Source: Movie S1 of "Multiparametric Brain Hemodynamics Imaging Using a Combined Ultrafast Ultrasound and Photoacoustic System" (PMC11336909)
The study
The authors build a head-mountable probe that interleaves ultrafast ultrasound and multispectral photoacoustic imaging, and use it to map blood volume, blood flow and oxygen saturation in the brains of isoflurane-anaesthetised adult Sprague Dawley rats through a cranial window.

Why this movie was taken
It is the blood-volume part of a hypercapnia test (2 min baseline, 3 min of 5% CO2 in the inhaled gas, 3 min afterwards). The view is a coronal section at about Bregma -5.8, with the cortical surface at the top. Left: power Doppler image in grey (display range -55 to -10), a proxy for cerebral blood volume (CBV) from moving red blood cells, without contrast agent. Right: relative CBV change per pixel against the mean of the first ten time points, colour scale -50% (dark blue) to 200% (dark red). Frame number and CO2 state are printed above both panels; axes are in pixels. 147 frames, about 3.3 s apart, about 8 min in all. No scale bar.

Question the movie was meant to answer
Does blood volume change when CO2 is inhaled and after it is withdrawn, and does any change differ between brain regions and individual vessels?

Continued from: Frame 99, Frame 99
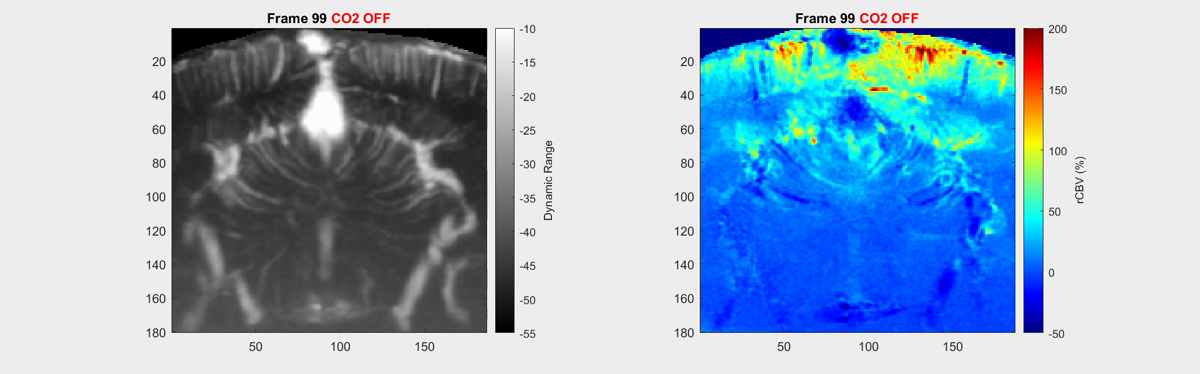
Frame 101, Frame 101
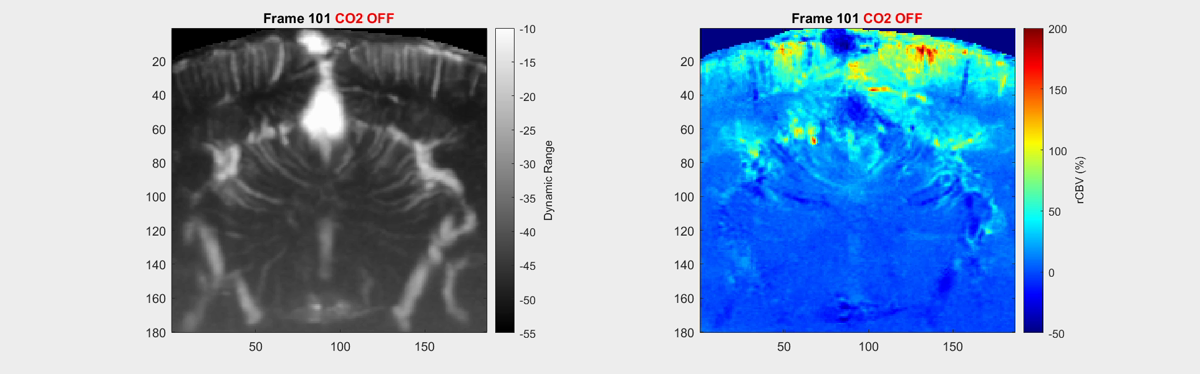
Cortical arterioles continue to regain tone, so the cortical bed loses more blood over these 7 s. Leading upper cortex slips to roughly 70-110% rCBV and its superficial peaks shrink again. Medial cortex in the other hemisphere also fades, and the small vessel beside the midline below the cortex drops further from the top of the scale.

The collicular bed keeps emptying alongside it: tissue over its dorsal surface fades to about 45%, and the deeper bed loses about a third of what it still held, to near 13%. The hotspot no longer falls, so single vessels probably recover at different rates, although a slight local vessel shift could also keep this spot high.

The ventral midline vessels and the strongest basal-trunk dip move closer to baseline, and the trunk on the other side now rises slightly above it. This again ties their signal change to the CO2 response, though rCBV cannot show whether flow, echo strength or filling recovers. The sagittal sinus, midline vein and low cortical columns remain depressed.

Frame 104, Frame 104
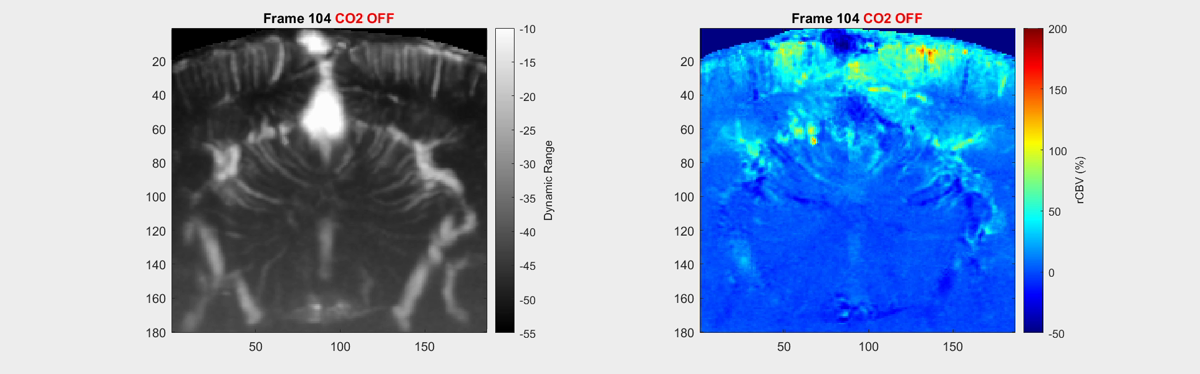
Cortical arterioles are still regaining tone as CO2 washes out, and over these 10 s the cortical bed empties further, frame by frame. Leading upper cortex slips to roughly 50-90% rCBV, with a few superficial peaks left near 130-150%, and medial cortex on the other side fades alongside it. Tissue between the peaks falls too, so the loss probably involves the wider microvascular bed and not only the larger penetrating vessels.

The small vessel beside the midline below the cortex drops to about 100% or less, and the dorsal collicular hotspot declines again, so its halt was probably only a pause or fluctuation. The collicular bed recovers at least as fast as the cortex: its dorsal surface falls from about 45 to 35% and its deeper bed loses nearly half of its remaining gain, to under 10%. The tegmentum, which showed little gain, stays near baseline.

The basal trunks keep recovering: the strongest dip weakens, while a trunk on the other side sits slightly above baseline. The midline vein becomes a little less negative, but the sagittal sinus and low cortical columns stay depressed, so large vessels do not recover together.

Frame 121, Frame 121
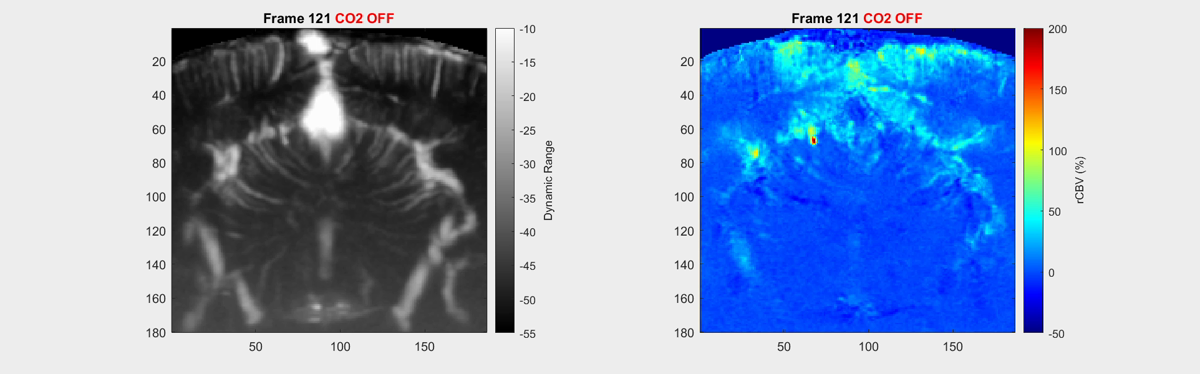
Most of the CO2-induced dilation has now reversed, and recovery is slowing. Over about 56 s, leading upper cortex falls to roughly 30-70% rCBV, with a few peaks near 100%. Most of the loss comes early; medial cortex in both hemispheres keeps a residual gain, while lateral and deep cortex come close to baseline. The deeper collicular bed empties almost completely, but the dorsal collicular surface dips to about 25% and then creeps back to about 30%, so it converges with the medial cortex. Slow venous emptying, incomplete CO2 clearance or baseline drift could maintain this superficial volume; gas alone should also hold the deeper bed up.

The sagittal sinus and large midline vein lose much of their deficit, and the ventral midline vessels return near baseline. This late reversal strengthens a CO2-dependent cause. The low collicular arcs have not followed and remain about 7% below baseline, and one basal trunk stays about 15% above it.

The dorsal collicular hotspot first fades, then rebounds to the top of the scale, while a lateral midbrain spot exceeds 100%. Neither fits simple washout, so my use of the hotspot as a recovery marker was unreliable; independent vasomotion or a local vessel shift is possible.

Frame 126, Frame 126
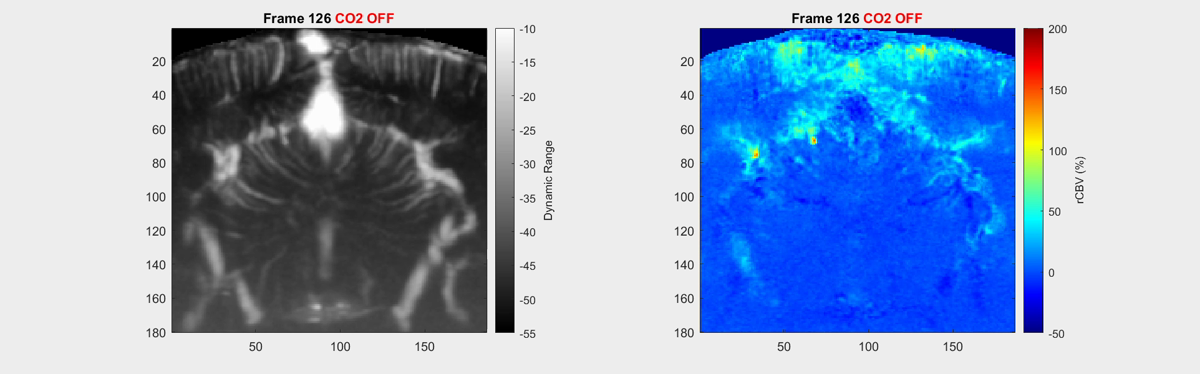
Cerebral vascular tone has nearly settled: over these 16 s cortical and dorsal collicular volumes barely change, so the rapid return of arteriolar tone appears largely over. Medial upper cortex in both hemispheres keeps roughly 30-70% rCBV, with a few peaks near 100%, and the dorsal collicular surface stays tens of percent above baseline. If remaining CO2 alone sustained this gain, it should keep shrinking as the gas clears; slow venous emptying, a shifted resting tone or baseline drift could also hold it up, and this short interval cannot separate them.

Two small vessels change in opposite directions. The dorsal collicular hotspot comes off the top of the scale, while the lateral midbrain spot climbs further, to roughly 130-150%. Because the beds around them are steady, local vasomotion or a slight change in one vessel's width or position fits better than a renewed CO2 response. The tegmentum stays near baseline, and one basal trunk remains slightly raised. The sagittal sinus has lost its deficit and is back at or just above baseline, whereas the large midline vein keeps a grainy, mild deficit and the low collicular arcs are still slightly below theirs.

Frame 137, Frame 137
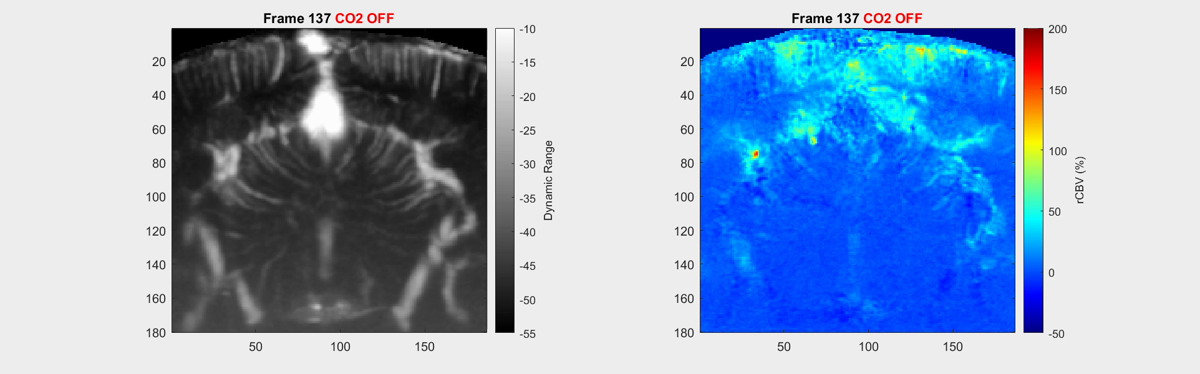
Cortical and collicular surface vessels settle at a volume above their original baseline rather than emptying back to it. Over another 36 s, upper medial cortex stays at roughly 30-70% rCBV, and the dorsal collicular surface also keeps its gain of tens of percent, while the deeper colliculus stays within a few percent of baseline. More than two minutes after CO2 was withdrawn, this persistence makes leftover gas alone a weaker explanation. A shifted resting tone, slow venous emptying or signal drift are all possible, and blood volume alone cannot separate them.

The large midline vein loses its remaining deficit and is now near or slightly above baseline, though still grainy, and the sagittal sinus rises to about 10-15% above its own. The low collicular arcs finally return to baseline. The raised basal trunk stays about 13-15% up. Large vessels are therefore still adjusting slowly while the tissue beds hold steady.

Small sites also diverge: the dorsal collicular hotspot drops to about 100%, whereas the lateral midbrain spot stays near 150% beside a small decrease. The tissue as a whole has hardly moved, so a local change in vessel width or position is likelier there than bulk displacement. A faint gain along the deep midline vessel is too weak to call a renewed response.

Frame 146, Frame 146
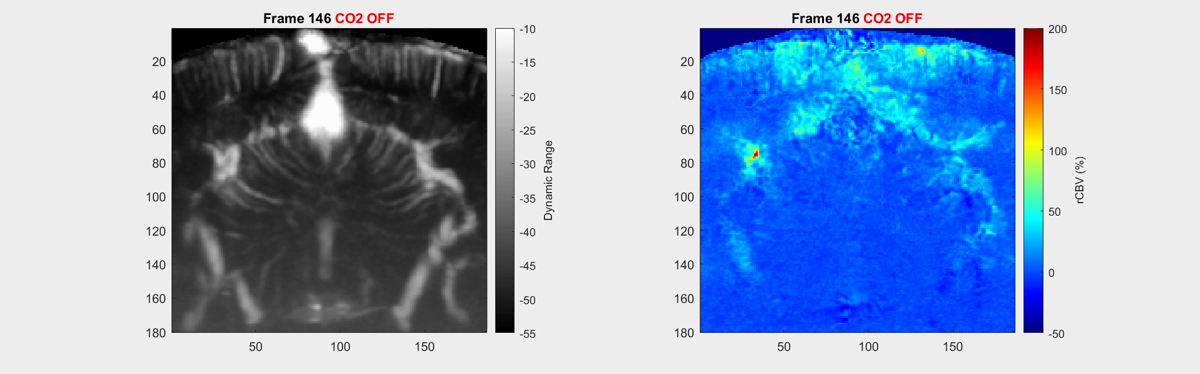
Medial cortical and dorsal collicular beds end the recording still holding more blood than at rest, with arteriolar tone apparently settled. Over these 30 s upper medial cortex slips only slightly, to roughly 30-60% rCBV with a few higher spots, and the collicular surface stays tens of percent above baseline, lower on one side than before. Three minutes after CO2 withdrawal, a shifted resting tone, slow venous emptying or signal drift remain possible.

The dorsal collicular hotspot fades until it merges with its surroundings, so its late rebound was transient, as local vasomotion or a slight vessel change could produce. The lateral midbrain spot, however, persists at about 150% or more, with a modest gain around it. The deep midline gain disappears, supporting the earlier view that it was no renewed response. The sagittal sinus turns grainier and sits about 20% above baseline on average, somewhat beyond its resting swings, so it has overshot rather than merely recovered; one raised basal trunk does the same.

The unchanged vessel layout shows that the same vascular tree carried the whole response: large and mostly reversible in cortex, smaller in colliculus and slight in tegmentum, where sensitivity was poorest, with large vessels often losing signal as tissue filled.

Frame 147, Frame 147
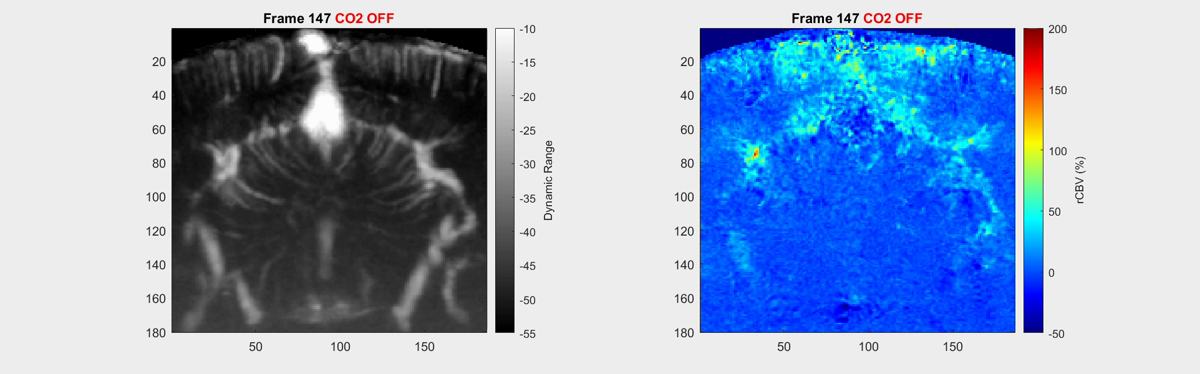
The cerebral vessels do not visibly change tone in this last 3 s step. Medial cortex and the dorsal collicular surface keep their leftover gain of tens of percent, and the tegmentum stays near baseline, so the recording ends before these beds have fully returned to their resting volume.

What differs is finer. The rCBV map becomes grainier everywhere, in cortex and vessel-poor tegmentum as much as around the midline, where the large vein shows more scattered losses but the same average. The ventral midline vessels dip slightly, and the lateral midbrain spot loses some of its peak while the tissue around it changes little. Arteriolar tone would not be expected to shift this abruptly at scattered sites, and the vascular tree keeps its layout and position. The first frame was just as grainy, so ordinary noise that is averaged less at the two ends of the recording fits better than movement or a new vascular response. It also shows that the exact height of the lateral spot is unreliable, although its raised value has lasted much longer than one frame.

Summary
In the rat brain, arteriolar smooth muscle sets vascular resistance. Inhaled CO2 is known to acidify the surrounding fluid and relax it, so downstream beds fill with blood. For the first two minutes, blood volume held near baseline. About 10 s after CO2 onset (frame 41, about 2:10; timing blurred by several seconds of averaging), colliculus and cortex began filling almost together. The colliculus reached half of its gain by about frame 45, the cortex only by about frame 55. Upper cortex caught up with the dorsal collicular surface near frame 51 (about 2:45) and kept climbing. By frame 72 (about 3:55) superficial cortex had gained 130-200% in places, while the colliculus levelled off at about 70% on its surface and 20-25% deeper, and the tegmentum stayed near baseline. Basal trunks lost signal early, midline veins later. After CO2 withdrawal (about 5:00) the trunks reversed first; cortex and colliculus then fell together, clearly by 15-20 s (frame 97, about 5:15), quickly at first (frame 104), then slowly. At about 8:00, medial cortex and the dorsal collicular surface still held tens of percent extra. The vascular layout never changed, so calibre, filling and flow probably changed within one fixed tree.

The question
Yes: the Doppler proxy for blood volume rises during CO2 and largely falls after withdrawal, and regions and vessels differ. Compare frame 1 (baseline), 46 (onset), 72 (strong cortical, moderate collicular, little tegmental gain), 104 (recovery) and 147 (incomplete return). The cortical and collicular rises are clear for this animal and plane. The depth gradient is not: background noise grows with depth, a known problem of ultrafast Doppler [PMC6358982], and dilutes deep changes, so a flat tegmentum need not mean unreactive vessels. The grey image also seems rescaled to its brightest vessel in each frame, so its general brightening during CO2 is not blood volume. At vessel level, Doppler power alone cannot name arteries and veins, but the companion flow recording helps: cortex with downward, arteriolar flow gains most, while the prominent low columns carry upward, venular flow. Lost signal need not mean lost blood. Values at 200% may be clipped, drift could explain some of the residual gain, and one recording cannot show reproducibility.

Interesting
1. Large vessels lose signal while tissue fills (frame 72), then recover, but not as one group. Basal trunks change within seconds of onset and withdrawal, ahead of cortex; the midline vein and sinus fall later, with cortex. Upward flow in the midline vein quickens from about 17 to at least 19 mm/s, near the top of its scale, which fits faster flow dispersing echo-rich red-cell aggregates [PMC10955029]. The basal trunks do not speed up, and one slows, so pressure or redistribution may matter there. The reversal is clear; the causes are uncertain. Measuring velocity, diameter and arterial pressure together, or repeating with microbubbles, would test them.

2. The colliculus fills to its plateau within about 30 s while cortex keeps climbing for three minutes. Its arterioles may have less reserve left under isoflurane. I am fairly confident of the timing, less of the cause, because noise also shrinks deeper gains. Graded CO2 in awake and anaesthetised animals, with noise subtracted and arterial CO2 and pressure recorded, would separate local reserve from systemic effects.

3. Medial cortex and the dorsal collicular surface stay filled three minutes after CO2, although lateral cortex and the deeper colliculus return close to baseline; the sagittal sinus and one trunk end 15-20% or more above theirs, and one lateral midbrain spot is still above 100% (frame 147). Slow venous emptying or a shifted resting tone could explain this; drift remains plausible, but bulk movement was too small to explain the spot. I am unsure. Longer recovery and a no-CO2 control would test this.

